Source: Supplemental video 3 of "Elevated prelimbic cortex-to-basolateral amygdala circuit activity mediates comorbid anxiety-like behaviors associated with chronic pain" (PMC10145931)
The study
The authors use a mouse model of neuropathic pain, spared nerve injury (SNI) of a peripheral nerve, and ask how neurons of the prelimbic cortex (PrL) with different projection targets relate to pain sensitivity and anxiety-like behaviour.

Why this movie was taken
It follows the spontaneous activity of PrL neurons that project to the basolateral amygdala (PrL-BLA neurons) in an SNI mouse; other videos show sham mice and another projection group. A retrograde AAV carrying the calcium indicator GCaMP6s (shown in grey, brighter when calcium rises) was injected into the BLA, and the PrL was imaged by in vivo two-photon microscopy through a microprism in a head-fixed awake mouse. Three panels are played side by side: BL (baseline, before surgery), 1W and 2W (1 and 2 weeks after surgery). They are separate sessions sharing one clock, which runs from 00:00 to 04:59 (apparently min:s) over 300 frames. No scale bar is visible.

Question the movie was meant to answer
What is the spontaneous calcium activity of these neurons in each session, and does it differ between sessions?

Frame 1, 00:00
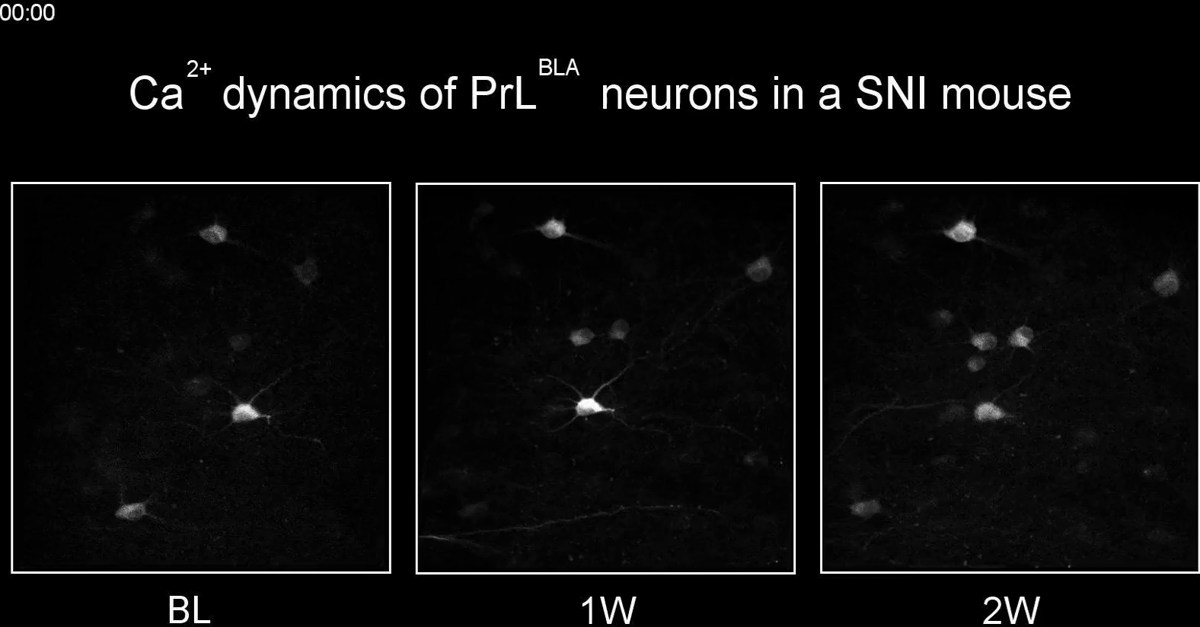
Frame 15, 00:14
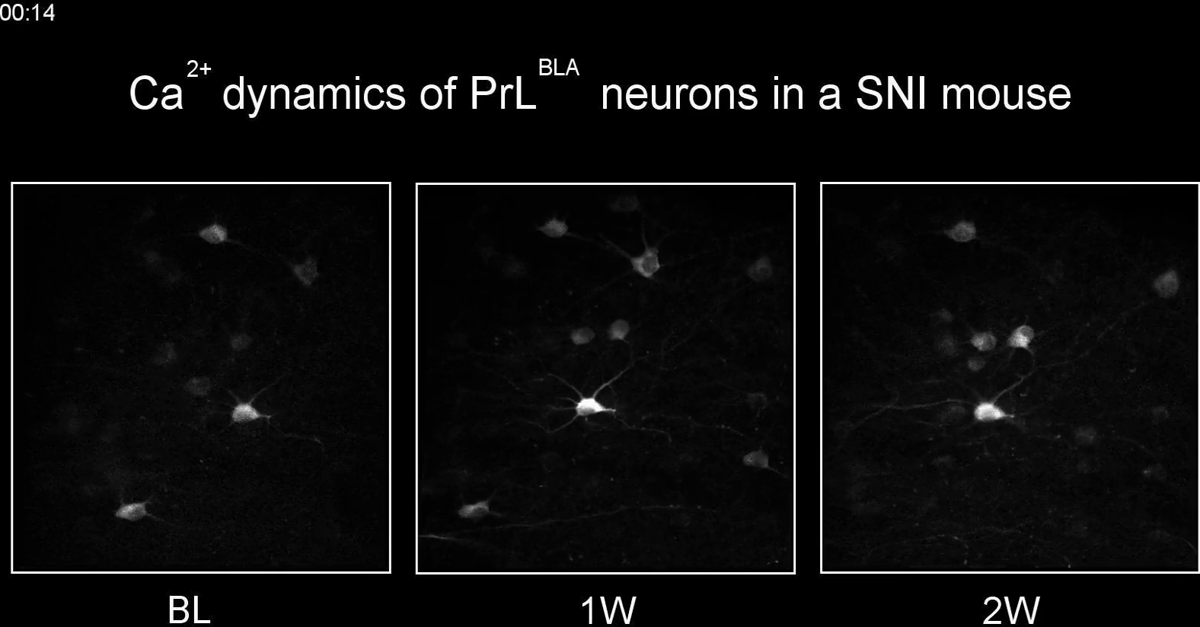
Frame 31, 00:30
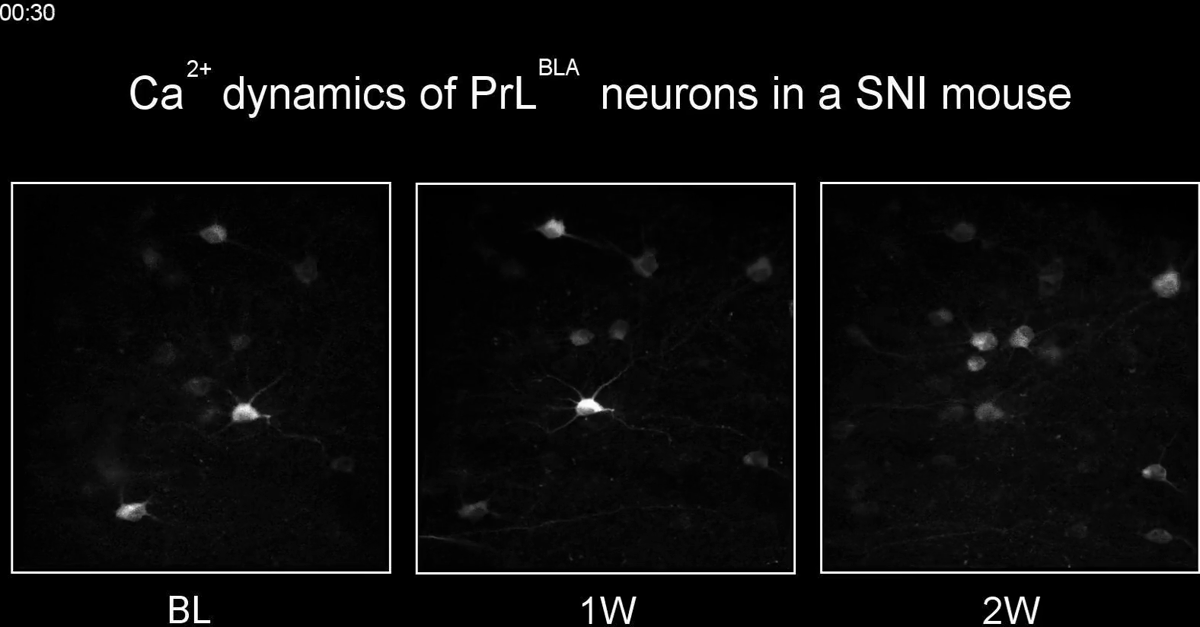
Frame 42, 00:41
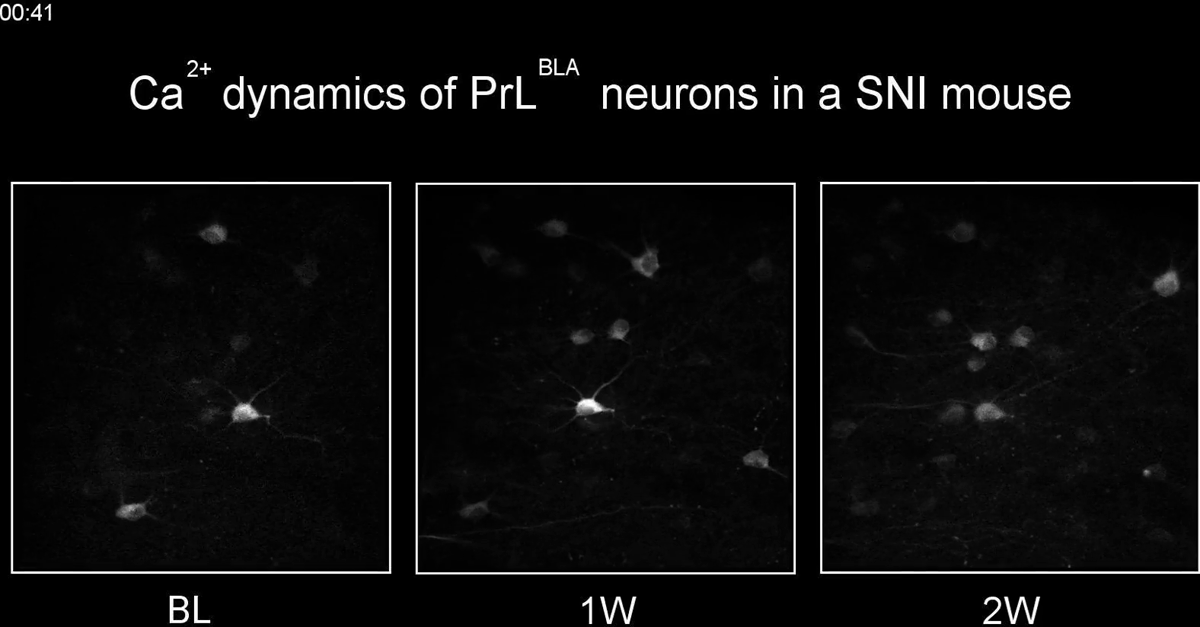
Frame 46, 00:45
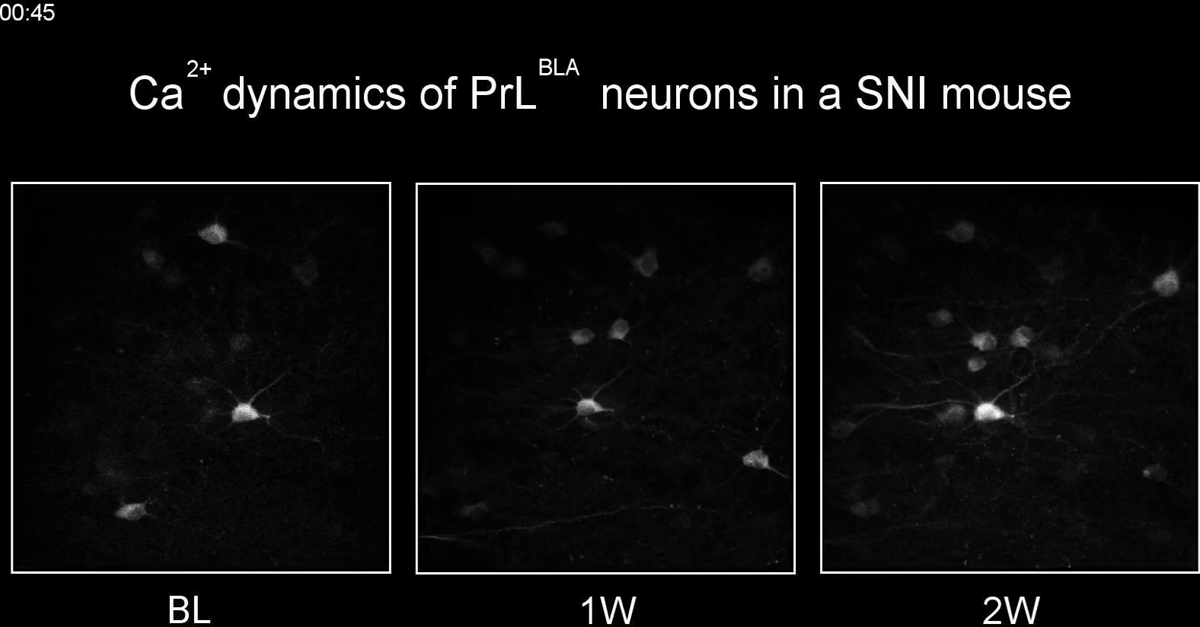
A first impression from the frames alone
The baseline field is displaced sideways, so several edge neurons that burst after injury could not have been seen before injury. Seen: the central, topmost/upper and lower neurons keep the same relative positions in every session, so the fields can be registered. At baseline this constellation sits about one sixth of a panel width closer to the right border than at 1 week or 2 weeks. The lower edge neuron at 1 week lies farther from the central neuron than the baseline panel extends on that side, and so do the upper edge cells and probably the lowest edge cell at 2 weeks. Inference: part of the apparent gain in visible and bursting cells after surgery comes from tissue not imaged, or cropped away, at baseline. The lower edge bursts at 1 week (00:48, 03:09, 03:34) therefore have no baseline comparison. The notes explained extra somata by focus, expression or activity, but not by this offset. The central neuron comparison is unaffected.

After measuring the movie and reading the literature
Baseline view missed later busy edge neurons
In this one movie the view before nerve injury was shifted about one sixth of its width from the views after injury, so four neurons at the edge of the later views, including the three busiest at two weeks, lay outside the earlier picture, and they account for part, but not all, of the apparent gain in activity.

First, what could not be done. The uncropped baseline recording is not available, so whether the microscope was repositioned or the picture was cropped is untested. The recount that could have refuted the finding came out mixed.

The movie invites comparison of one patch of prelimbic cortex before nerve injury and one and two weeks after. The patches are not the same. The two later fields agree within about 5 pixels, but the baseline field sits 64 pixels to one side, one sixth of the panel. Seven shared cell bodies give the same answer. There is no drift inside a session.

All four prominent neurons along the right edge after injury project 15 to 39 pixels beyond the baseline border under every fit, in both later sessions. The lower one fires the large bursts at 00:48, 03:09 and 03:34 at one week. Their activity before injury is unknown. The first reader was right, with corrections: a second upper-right cell at two weeks lies inside the baseline field and was simply not visible, and the lowest cell is active at two weeks but had one event at one week.

Whole panels give 69, 121 and 176 events; tissue seen in all sessions gives 66, 83 and 120. The unmatched strip is roughly half of the gain at two weeks, stable over thresholds and with automatic cell finding, and 43 to 84% at one week, depending on threshold. In common tissue the rise is not significant at one week and remains at two weeks by event count (p about 0.01). Other measures disagree: mean dF/F, pixel signal and a measure modelled on the paper's own show no steady rise. So the offset inflates the impression of more bursting, and whether the rest is biology is not settled here. This is one mouse.

None of the three other movies repeats this sideways shift, though the sham PAG movie moves up to 30 pixels. The same detector gives no rise in the sham BLA movie.

The paper does not mention or show the offset. It reports paired tests on 131 neurons from six mice, so neurons without baseline should have dropped out. That is inference, and nothing here tests the published result. Field shifts are a known problem. This is a caution for anyone reusing the movie, not a biological discovery.

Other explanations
1. The four edge cells were in view at BL but silent, unexpressed or out of focus: rejected, no BL pixel covers them. Likelihood 0.02. It does hold for other 2W somata mapping inside BL, e.g. (337,101), (321,344), (344,313), so focus or expression adds extra somata.
2. The offset is the whole session difference: not supported at 2W (common tissue 46 to 76 events in 14 matched cells, p=0.008; 67 to 122 in 36 forced ROIs, p=0.011). At 1W the common-tissue change is not significant (p=0.17 in 16 matched cells, p=0.49 forced), so it could be the whole difference there. Likelihood overall 0.05.
3. The remaining 2W rise is a true injury effect: undecided. In 11 neurons matched in all sessions event counts rise (Friedman p=0.008), but a paper-like integrated measure (p=0.44), maximum (p=0.91) and 3-SD peaks (p=0.052, falling) do not. Brightness and focus differ. In the sham BLA movie the same detector gives 147, 125, 140 events, so it does not rise by itself there.
4. Drift within a session: rejected, under 0.5 px.
5. Wrong registration: rejected, single clear peak and independent soma fit.

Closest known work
Nearest opened: PMC9142684 (SCOUT; passages) names shifts in field of view as a difficulty in following neurons between sessions. PMC7438060 (passages) says field alignment is needed to identify the same neurons and that few common neurons is a known difficulty. Same problem; both are methods papers without injury comparisons. PMC11992088 (abstract only): corrects misalignment across large field changes. PMC5919951 (abstract only): ACC hyperactivity in neuropathic pain, related biology only. Left as new: only the offset in this particular movie and its size.

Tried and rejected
Drift and misregistration rejected. Offset as the full cause at 2W rejected. A fault in all movies: not seen, 0 of 3. Measures against a clear gain: pixel mean dF in common tissue 1.61, 1.31, 2.66-free of any steady rise, i.e. 1.61 (BL), 1.31 (1W), 1.66 (2W); mean dF/F in common cells 0.285, 0.266, 0.269; paper-like integrated activity in common cells falls, mean 175, 166, 134. The paper-like measure flags nearly every fluctuation and is not a replication of theirs. Sliding a 64-px strip over the later panels, the right edge holds the largest event share (0.31-0.32; elsewhere at most 0.22). In sham BLA the right-edge blobs also hold 22-34% of events, so a busy edge is not peculiar to SNI.

